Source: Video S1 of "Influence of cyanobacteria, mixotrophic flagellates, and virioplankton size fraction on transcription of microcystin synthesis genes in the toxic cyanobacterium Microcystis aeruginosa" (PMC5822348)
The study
The authors grow the toxic cyanobacterium M. aeruginosa with other microorganisms, or with filtered lake water, and measure transcripts of two microcystin synthesis genes. One partner is Ochromonas danica SAG933-7, a unicellular mixotrophic flagellate that grazes on phytoplankton.

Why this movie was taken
It is the no-prey condition, to be compared with a second movie of O. danica co-cultivated with M. aeruginosa for two days. O. danica is in Ochromonas medium without prey bacteria. The image looks like ordinary colour transmitted-light microscopy; no fluorescent marker is described, so colours are those of the unlabelled cells. Single field, 640 by 480 pixels; no scale bar or clock is printed, and magnification and frame interval are not stated. About 222 of 1346 frames are distinct.

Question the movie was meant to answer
How do O. danica cells behave when no prey is present?

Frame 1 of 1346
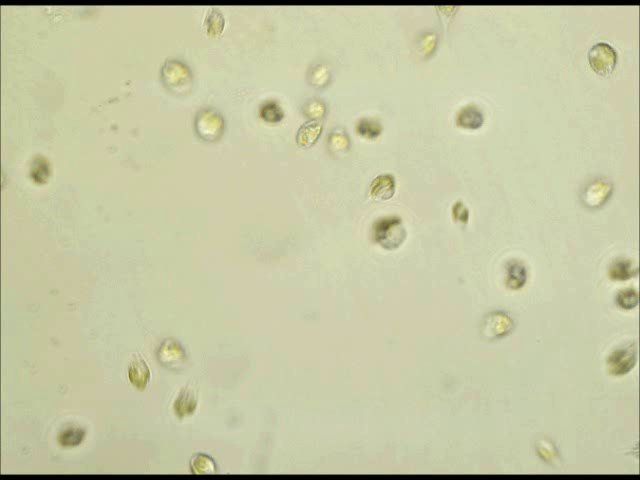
These are single cells of Ochromonas danica, a wall-less chrysophyte that feeds in several ways. In work on this genus, a long hairy flagellum beats at the front, pulling the cell forward and drawing water and particles toward it, while a second, short flagellum sits beside it. Prey touching the front is engulfed into a food vacuole; O. danica is well known for taking in bacteria this way (PMC3008680). The plastid, carrying chlorophyll and fucoxanthin, adds photosynthesis, and rich medium allows uptake of dissolved nutrients. This no-prey culture gives the baseline: how the cells swim and look when there is nothing to catch, before comparison with cells kept with Microcystis.

The population is dispersed. Roughly thirty cells lie mostly apart at different depths, so focus accounts for much of their dark or bright look. Many hold a pigmented plastid to one side of a clear region, probably the vacuole that stores chrysolaminarin; in the related Poterioochromonas, cells living on dissolved organic food carry one such vacuole filling more than two thirds of the cell (PMC9147812). Rounded, oval and tapered bodies fit a flexible surface without a wall, and differing sizes may reflect growth stage. Several cells have comb-like, doubled edges, suggesting that they moved while the frame was recorded and are already swimming; flagella are not resolved. No Microcystis-like clusters or recognisable ingested prey are visible, though bacteria could escape detection at this resolution.

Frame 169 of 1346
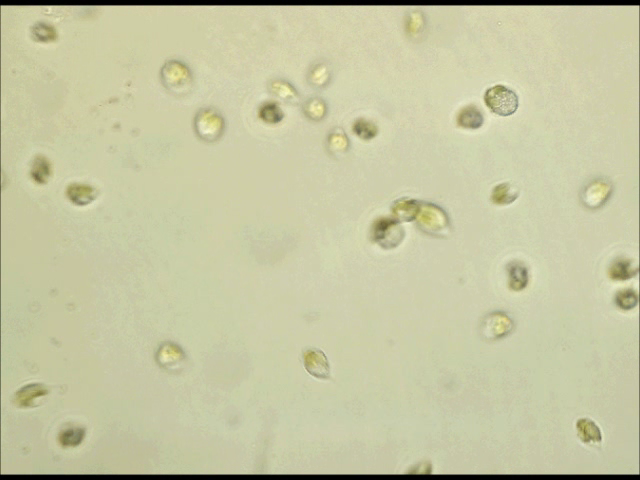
The culture now separates into two behaviours: roughly half the cells hold their places throughout, while the others swim through and are replaced by new arrivals. The swimmers are often tapered, with a clear pointed end, and cross open water without accumulating at any one spot, consistent with flagellar swimming rather than bulk flow, which would also carry loose cells together. The settled cells are either dark or bright at fixed focus, so they probably rest on opposite glass surfaces, with swimmers passing between.

One tear-shaped cell in the upper group does something in between. Its narrow tail stays at the same small settled neighbour while its body shifts below it, then between about frames 115 and 145 the body swings through more than a right angle to the neighbour's other side, the tail still aimed at it. This is how a cell held loosely by its tail would move while its flagellum keeps pulling. Ochromonas can anchor by its posterior end, and in related flagellates anchoring turns flagellar thrust into a feeding current, but no stalk or current is resolved here.

A large, rounded, granular cell moves slowly to beside a settled cell. Two swimmers now overlap the large vacuolated cell, but this may be different depths; no engulfment is visible.

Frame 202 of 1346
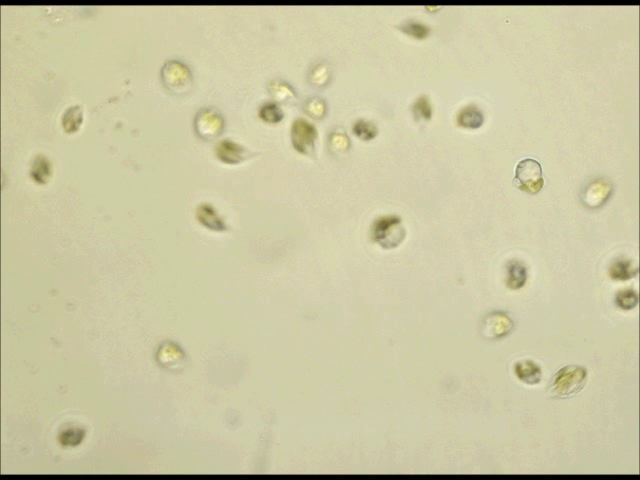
The free-swimming cells lead with the blunt, plastid-bearing end and trail a clear, tapered tail. This fits a front flagellum pulling each body through the medium, although the flagellum itself is not resolved. The pair that overlapped the large vacuolated cell swims off intact while that cell stays put, so the overlap was a near pass or a difference in depth, not feeding.

Steering is individual. One small swimmer slows, turns sharply and leaves on a new heading with its tail swung behind it. Two others, travelling in nearly opposite directions, cross and separate without sticking, further evidence against bulk flow. Turns like this probably come from a change in beat direction; nothing visible triggers this one.

The large granular cell drifts away from its settled neighbour, then shows a big clear vacuole capped by plastid, probably because it rolled or changed depth rather than filled so quickly. Most settled cells do not move, and no capture is visible.

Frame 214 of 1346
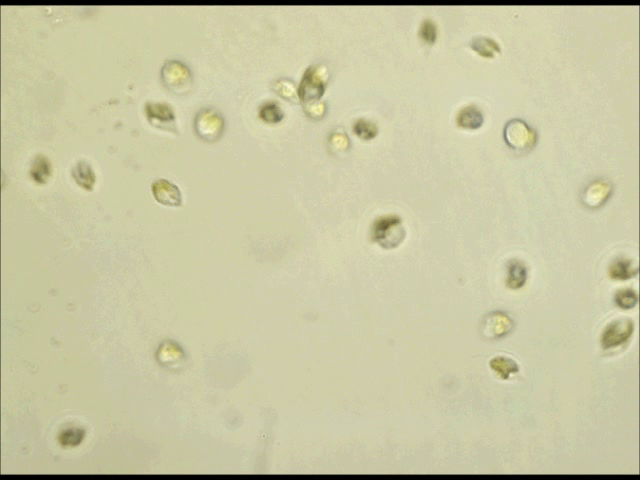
The swimmers keep cruising without prey, each on its own heading. Most travel about one body length per six frames with the plastid-bearing end forward and the tail behind, as a front-pulling flagellum would produce. One passes across a settled cell and comes out intact, leaving the settled cell in place, and a large swimmer now overlaps settled cells in the upper group. These look like depth crossings; no capture is visible.

The cell with the large clear vacuole settles an earlier question. Its plastid swings from one end of the vacuole to the side while the vacuole stays about the same size, so the cell is rolling, not filling. It creeps at first, then moves faster.

Two neighbours near the lower edge separate; the slower one takes on a notched, uneven outline. A wall-less body bending, or a lobed plastid turning into view, could explain that. One smaller swimmer seems to travel narrow end first, so blunt-end leading may not be universal, although its orientation is uncertain.

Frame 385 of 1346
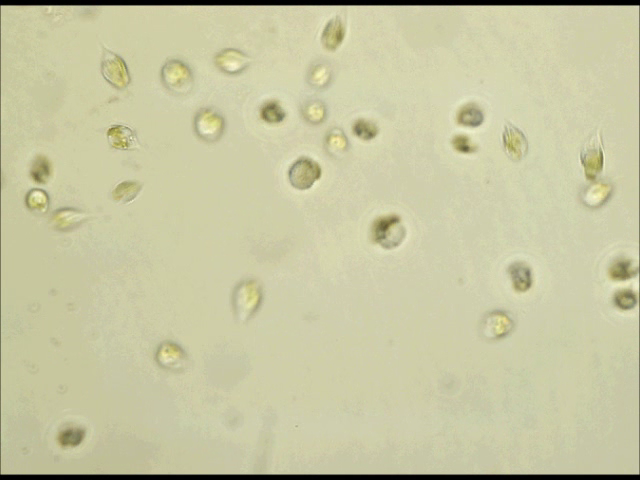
Swimming and holding still are states that a single cell can switch between. The tear-shaped cell in the upper group keeps its place until about frame 320, its tail still aimed at the same settled neighbour. Its body then swings over the dark settled cell beside it and stays there briefly around frames 337 to 349. By frame 355 it is off, and it swims past another settled cell with its front leading and its tail behind. This fits a cell tethered loosely by its posterior end and then released, though no stalk is resolved and slow hovering is possible.

The swimmer that overlapped the upper settled cells has gone, leaving them in place, so it was crossing at another depth. The large vacuolated roller, followed without a break from the previous frames, swims into the same group, where it nearly halts for about 70 frames, turning as it overlaps settled cells, and then creeps away. Its plastid turns from one side to another, consistent with continued rolling; the halt could mean weak propulsion, a loose hold or a change in flagellar beat. Other tapered swimmers keep arriving and leaving, with no capture or lasting aggregation visible.

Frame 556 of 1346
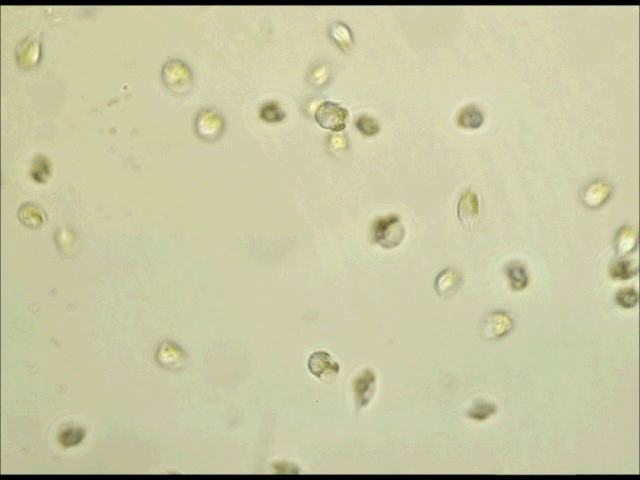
The large granular cell still propels itself, but inefficiently. Over this interval it follows a slow loop away from the upper settled cells, up beside them and back among them. It then holds almost the same place while its plastid keeps shifting around the clear, granule-speckled region. Continued turning on the spot suggests that its flagellum still beats, perhaps against a loose hold or with its thrust poorly directed, although neither a flagellum nor a tether is resolved. It is in sharp focus while the settled cells beneath it are blurred, so it is probably at another depth and not pressing on them or engulfing them.

Lingering also occurs elsewhere: a smaller rounded cell stays beside a settled cell at upper left, then is gone, leaving that cell intact. Tapered swimmers meanwhile keep crossing and being replaced, and most settled cells keep their places. Without prey, encounters remain brief or harmless, with no visible capture; the granules cannot be identified as food.

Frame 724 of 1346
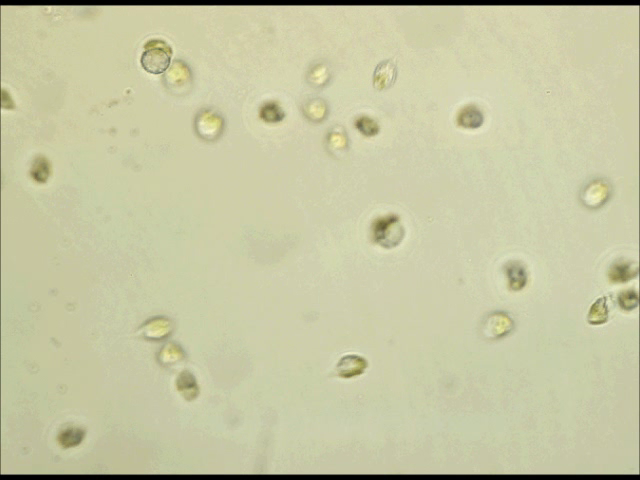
The large granular cell stops turning on the spot and travels, so its weak progress was at least partly a temporary state, not just the poor propulsion my frame 556 note proposed. It leaves the upper settled group, speeds up to roughly two body diameters per 28 frames, still slower than the usual swimmers, then nearly stops beside another settled cell. Throughout, its plastid shifts from side to cap, consistent with continued rolling, while its changing focus suggests that it also moves in depth. A release from a loose hold followed by a new one would explain this, but so would changes in flagellar beat. Every settled cell it passes stays intact.

At the right edge, a swimmer probably does something similar: it lingers beside two settled cells, ragged and curved, then appears tapered, its narrow end toward them. A flexible, wall-less body held near its tail could do this, though turning could mimic it. Other swimmers keep passing, with no visible capture.

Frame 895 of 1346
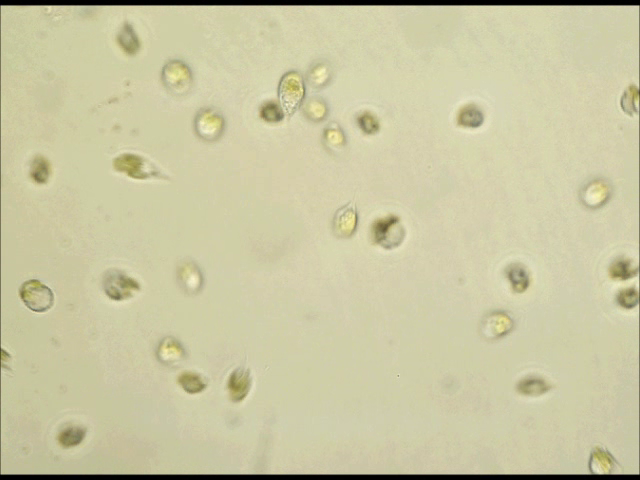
The large granular cell breaks away from the upper settled cells and swims freely, so its bulk and vacuole do not prevent real propulsion. It first turns its plastid around almost in place, passes over another settled cell, then crosses open water at about three to four body diameters per 28 frames, changing heading along the way. That approaches the usual swimmers' pace, so the persistently poor propulsion I suggested at frame 556 now looks unlikely. Changed flagellar beating or release from a loose hold could explain the switch. It ends near the left edge. A second large vacuolated cell, darker because it lies at another depth, has meanwhile entered from that edge; the two pass side by side around frame 880 and separate intact.

Near the upper group, a large tapered, granular cell, probably the same individual in successive views, swims in front first, reverses its orientation, then lingers. Its narrow tail swings while its body centre stays nearly still, which looks more like steering in place than pivoting on a tail anchor. The settled cells around it remain intact, with no visible capture.

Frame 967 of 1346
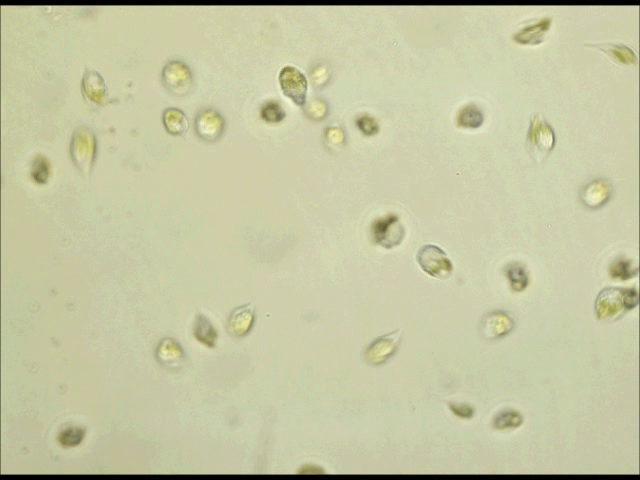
A large vacuolated cell, the one that entered from the left edge late in the previous interval, swims with full, sustained propulsion. It crosses from the left side to the middle of the field at roughly 1.5 body diameters per 12 frames, with its plastid-bearing end mostly in front. It passes over the settled vacuolated cell and emerges on the far side. The settled cell keeps its place, outline and plastid position, so they were probably at different depths and nothing was eaten. The large granular cell that I have followed through its rolling and pausing leaves by the left edge in the same period. At least two such cells therefore exist, and steady swimming by one and halting progress by the other show how widely bulky cells vary.

In the upper group, the large tapered cell holds its place throughout, becoming more pear-shaped with a short tail kept toward its settled neighbours. That makes a loose posterior hold more plausible than the steering I favoured at frame 895, though no attachment is resolved. Smaller swimmers meet and overlap briefly, but no lasting pair or capture is visible.

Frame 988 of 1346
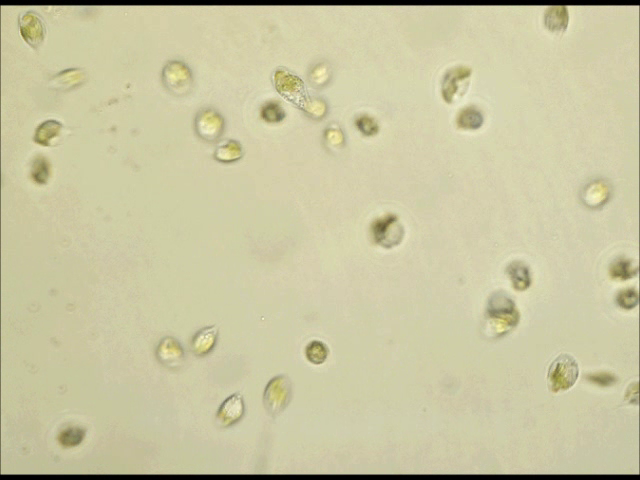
The large tapered cell in the upper group strengthens the case for a posterior hold. Its tail, a blunt stub at first, draws out into a clear, granular strand whose tip reaches a settled neighbour within about ten frames and then stays over it. Its plastid-bearing front shifts slightly the other way, so the body becomes about a quarter longer. Flagellar pull against a held tail could stretch a wall-less body this way, though tilting into focus could add apparent length and no attachment is resolved.

Elsewhere two bulky, vacuolated cells keep swimming, both led by their plastid ends. One curves over a settled cell, slowing late, so that overlap is still unresolved. The other leaves the right-hand settled pair, exposing an intact cell where it had overlapped. A small tapered swimmer then meets it and emerges on the far side uneaten, probably at another depth.

A mid-field swimmer stalls and turns from tailed to round within about seven frames, probably by pointing end-on; tail retraction is also possible. No capture is visible.

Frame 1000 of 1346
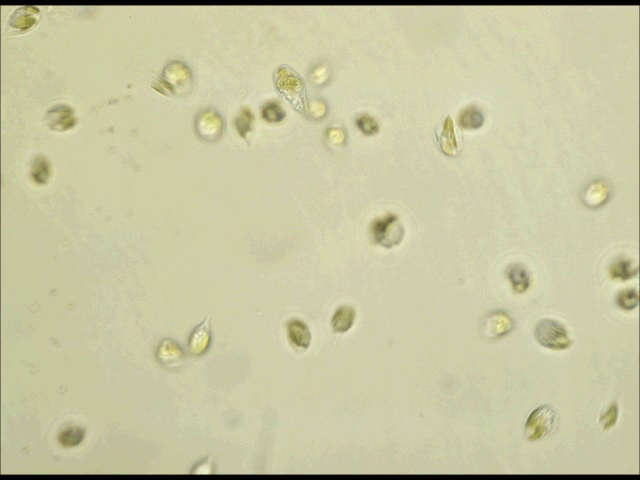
Swimming again proves harmless to the settled cells. The bulky, vacuolated cell whose overlap was unresolved swims clear, plastid end first, and uncovers an intact settled cell, so it had probably crossed at another depth. The second bulky cell also keeps moving with its plastid end ahead, and a third large cell skirts the settled cell at upper right. That third cell looks broad, then narrow, perhaps because a flattened or bent body is rolling, though wall-less cells can also deform.

The round mid-field cell becomes oval and tailed again as it swims off, tail behind. That favours the end-on view I suggested at frame 988 over tail retraction.

In the upper group, the large tapered cell keeps its front in place and its drawn-out length. Its tail tip overlies the neighbour for most of the interval and lies only at that cell's edge at the end, as a slight swing of the tail or a tilt would produce. Whether the hold, if there is one, is on that cell or on the glass beside it cannot be told. Near the lower left, another tapered cell holds station while its tail lengthens, though a tilt could contribute. No capture is visible.

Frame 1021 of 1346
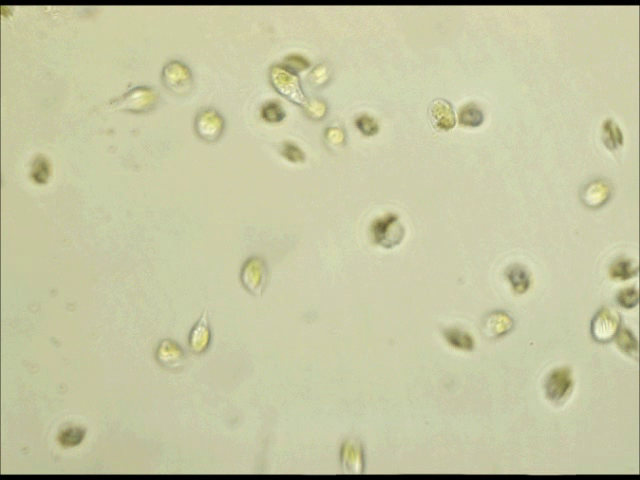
Large swimmers now show how tightly they can steer. Near the lower right, one bulky, vacuolated cell turns from a sideways course toward the settled pair, while another heads downward, looks foreshortened, then leaves almost the opposite way. Both turns take about ten frames, with the plastid end again in front afterward. This fits a front flagellum changing its pull and swinging the body round; no collision or prey precedes either turn.

The third large cell lingers beside its settled neighbour, changing from narrow to round to broadly oval. Tumbling in place explains this better than a passing swimmer, though deformation remains possible.

In the upper group, the large tapered cell keeps its position with its tail tip again on the settled neighbour, as a lasting hold there would require; depth overlap remains possible. The lower-left tapered cell also holds station, its tail tip nearly fixed in open water and its front beside a settled cell. Passing swimmers leave settled cells intact, with no visible capture.

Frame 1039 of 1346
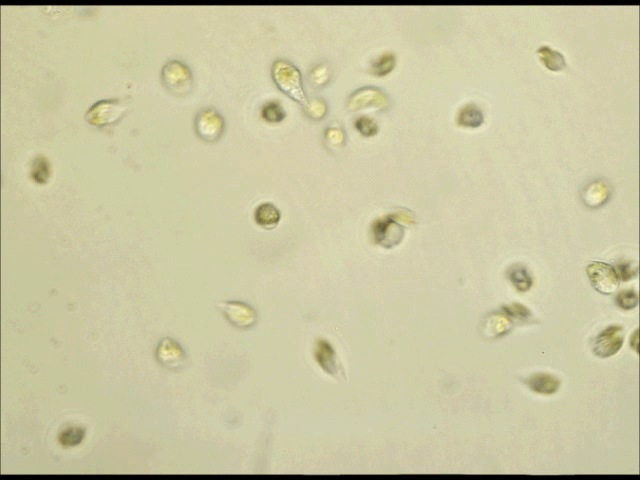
The lower-left tapered cell moves as if held by the tail. Its plastid-bearing front swings through roughly 70 degrees, moving nearly a body length away from its settled neighbour. Up to about frame 1033 the tail tip shifts by less than half a body length; by the end the whole cell is starting to travel. A loose hold would turn a pulling flagellum's thrust into this kind of pivot; tight steering remains possible, and no attachment is resolved. In the upper group, the large tapered cell keeps its tail over the same neighbour as a dark swimmer leaves from behind its front.

The third large cell stops lingering and swims to the upper group, ending crescent-shaped beside another settled cell, probably as its flexible body bends or its curved plastid comes into view. A mid-field swimmer stalls and rounds up, while one near the lower edge swims inward; both turn from bright to dark, so probably change depth.

Two small swimmers now overlap settled cells; those overlaps are unresolved, but no capture is visible.

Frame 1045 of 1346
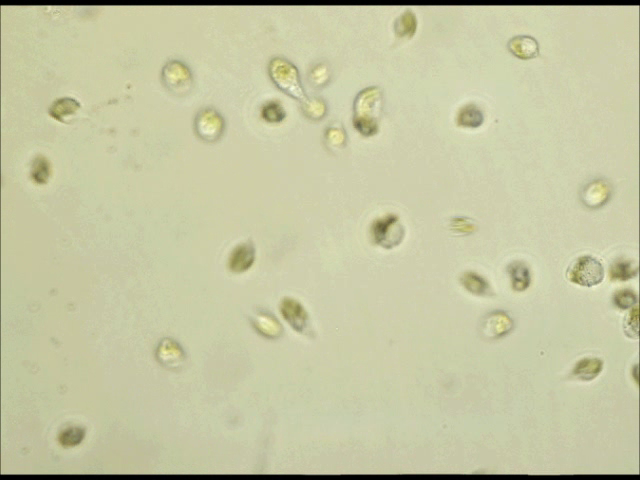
The lower-left tapered cell is now swimming freely: its tail tip shifts nearly a body length along with the body, trailing behind the plastid-bearing front. So any hold had ended. Lingering with a nearly fixed tail tip, swinging round and then leaving front first is the order expected of a tethered cell that lets go, though slow steering could look the same. The large tapered cell in the upper group still keeps its tail over its neighbour and remains the better candidate for attachment.

Both unresolved overlaps end harmlessly. The two small swimmers leave, one with its tail clearly behind, and the settled cells they covered are intact, so they probably passed at different depths. The mid-field cell that had rounded up moves off oval and tailed, again favouring an end-on view over tail retraction.

The third large cell swings its long axis from crosswise to upright and now overlaps its settled neighbour. Its curved plastid lies along one side of a clear region, so its crescent look was probably orientation rather than bending. No capture is visible.

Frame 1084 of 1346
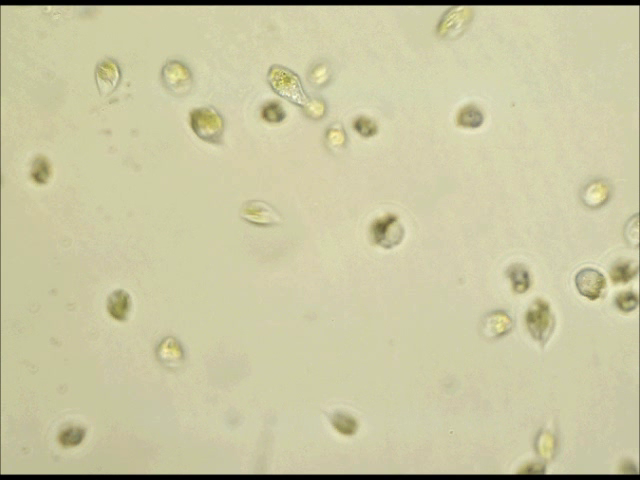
Large cells meet smaller ones without eating them, even head-on. A bulky, tapered swimmer enters from the lower edge, slows and rounds up as a small tailed swimmer reaches its side. Within about six frames the two separate in opposite directions, each intact with its tail behind. Rounding is probably the cell tipping end-on; a brief contact is possible, but depth could explain the overlap.

The third large cell swims out toward the upper edge, exposing an intact settled neighbour, so that overlap was harmless too. Beside the right-hand settled pair, a vacuolated cell barely travels while its plastid shifts from one side to the lower end, again rolling on the spot.

The large tapered cell in the upper group keeps its tail over its neighbour for the whole interval. Its narrow neck shortens and thickens at the end, as a flexible, wall-less body could do when tension relaxes, although tilt could mimic this. A dark swimmer now overlaps a settled cell at upper left; that one is unresolved.

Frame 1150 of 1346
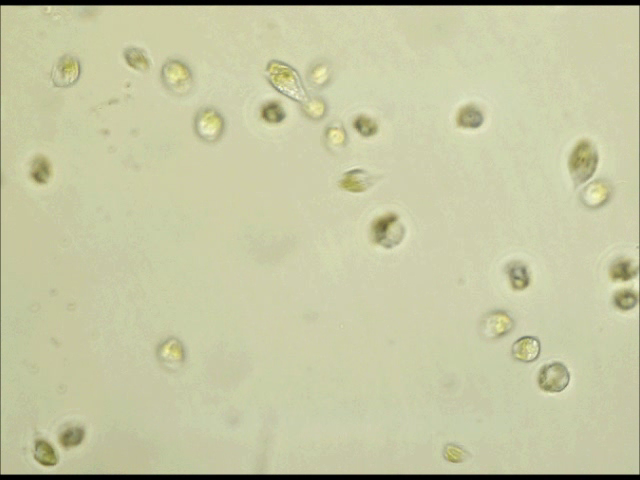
The big vacuolated cell stops rolling on the spot and swims away, so its near-standstill was again temporary. It drifts against the right-hand settled pair while its plastid swings from the lower end to the side and back, then crosses toward the lower edge, mostly plastid end first, leaving both settled cells intact. Release from a loose hold or a change in flagellar beat could explain the switch. A smaller tailed cell swims ahead on a similar course; they end closer, but two brief parallel paths are not evidence of pursuit.

The tailed swimmer near that pair, probably one individual throughout, passes two settled cells with its tail behind and uncovers both. The unresolved upper-left overlap also ends harmlessly: the dark swimmer leaves and the settled cell remains.

In the upper group, the large tapered cell keeps its tail over its neighbour throughout while its front changes outline slightly. This persistence favours a posterior hold, though no attachment is resolved. No capture is visible.

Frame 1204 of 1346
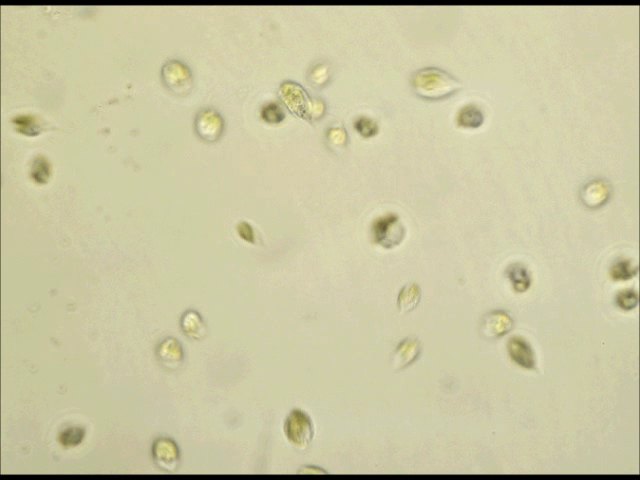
The large tapered cell in the upper group moves toward its tail end for the first time. Its narrow neck holds for most of the interval, then the body shortens and its front shifts toward the settled neighbour it had been touching, until the two partly overlap. A front flagellum normally pulls the other way, so a contracting tail or relaxing tether could explain this. The tail tip now appears just past the neighbour, though, so release and drift, or tilting, remain possible.

At the right, a large tapered cell swims away and uncovers another intact settled cell. It turns as its outline looks notched, then heads across with its tail behind, quickening from about one to one and a half body lengths per nine frames. It also turns from dark to bright, so probably changes depth. The bulky vacuolated cell leaves by the lower edge as the nearby small swimmers diverge, giving no support to pursuit. No capture is visible.

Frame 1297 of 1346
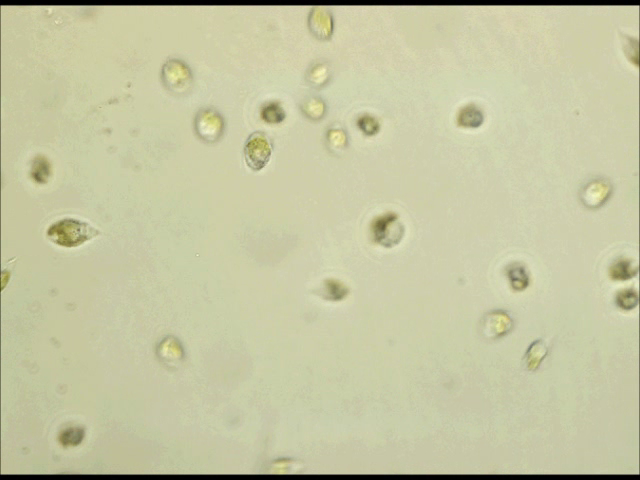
The large tapered cell in the upper group finally gives up its position. Probably the same individual first swings crosswise over its settled neighbour, then turns again and uncovers that neighbour intact by frame 1266. It next overlaps the dark settled cell with its tail pointing away from both, and ends rounded, about a body length clear of the group. Any tail hold on that neighbour was therefore temporary, as a flagellate switching between holding and swimming would show. Its last shift is toward its clear, granular end, so drift, a pull from a retained hold or an unseen turn is as likely as forward swimming.

A large swimmer, probably the one near the lower edge earlier, meanwhile crosses toward the left side at roughly one to one and a half body lengths per 15 frames, tail mostly behind. Smaller swimmers overlap settled cells at upper left and right, then leave them intact. Without prey, cruising and temporary holding continue, with no visible capture.

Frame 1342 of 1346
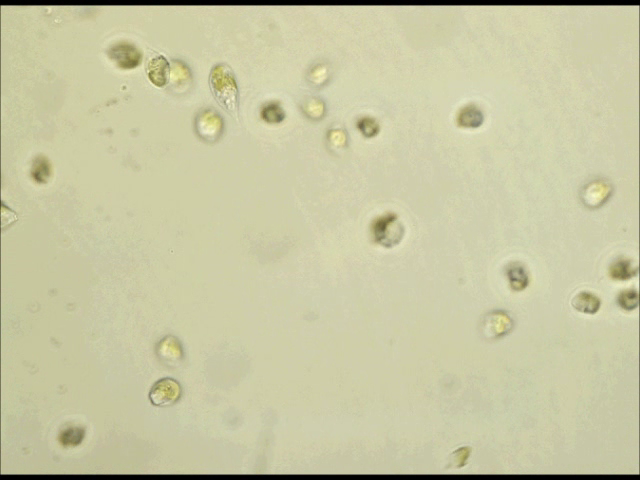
The large tapered cell of the upper group now clearly swims away under its own power. Its front swings round and leads, with the tail trailing behind. It passes between a bright and a dark settled cell, quickly at first and then at a third to half a body length per seven or so frames. It ends drawn out, with a pale tail. This sustained plastid-first travel confirms that it has switched to swimming, leaving only the backward shift in my frame 1297 note unexplained.

Three other swimmers slow next to settled cells: one entering from the lower edge, one at upper left that now overlaps its neighbour, and probably the mid-field swimmer, after crossing an intact settled cell. They may be nearing a surface or easing their beat, but three cases do not show attraction. Near the end of this no-prey movie, cells still alternate between cruising and lingering, and no capture has been visible; uptake of tiny particles could have escaped detection.

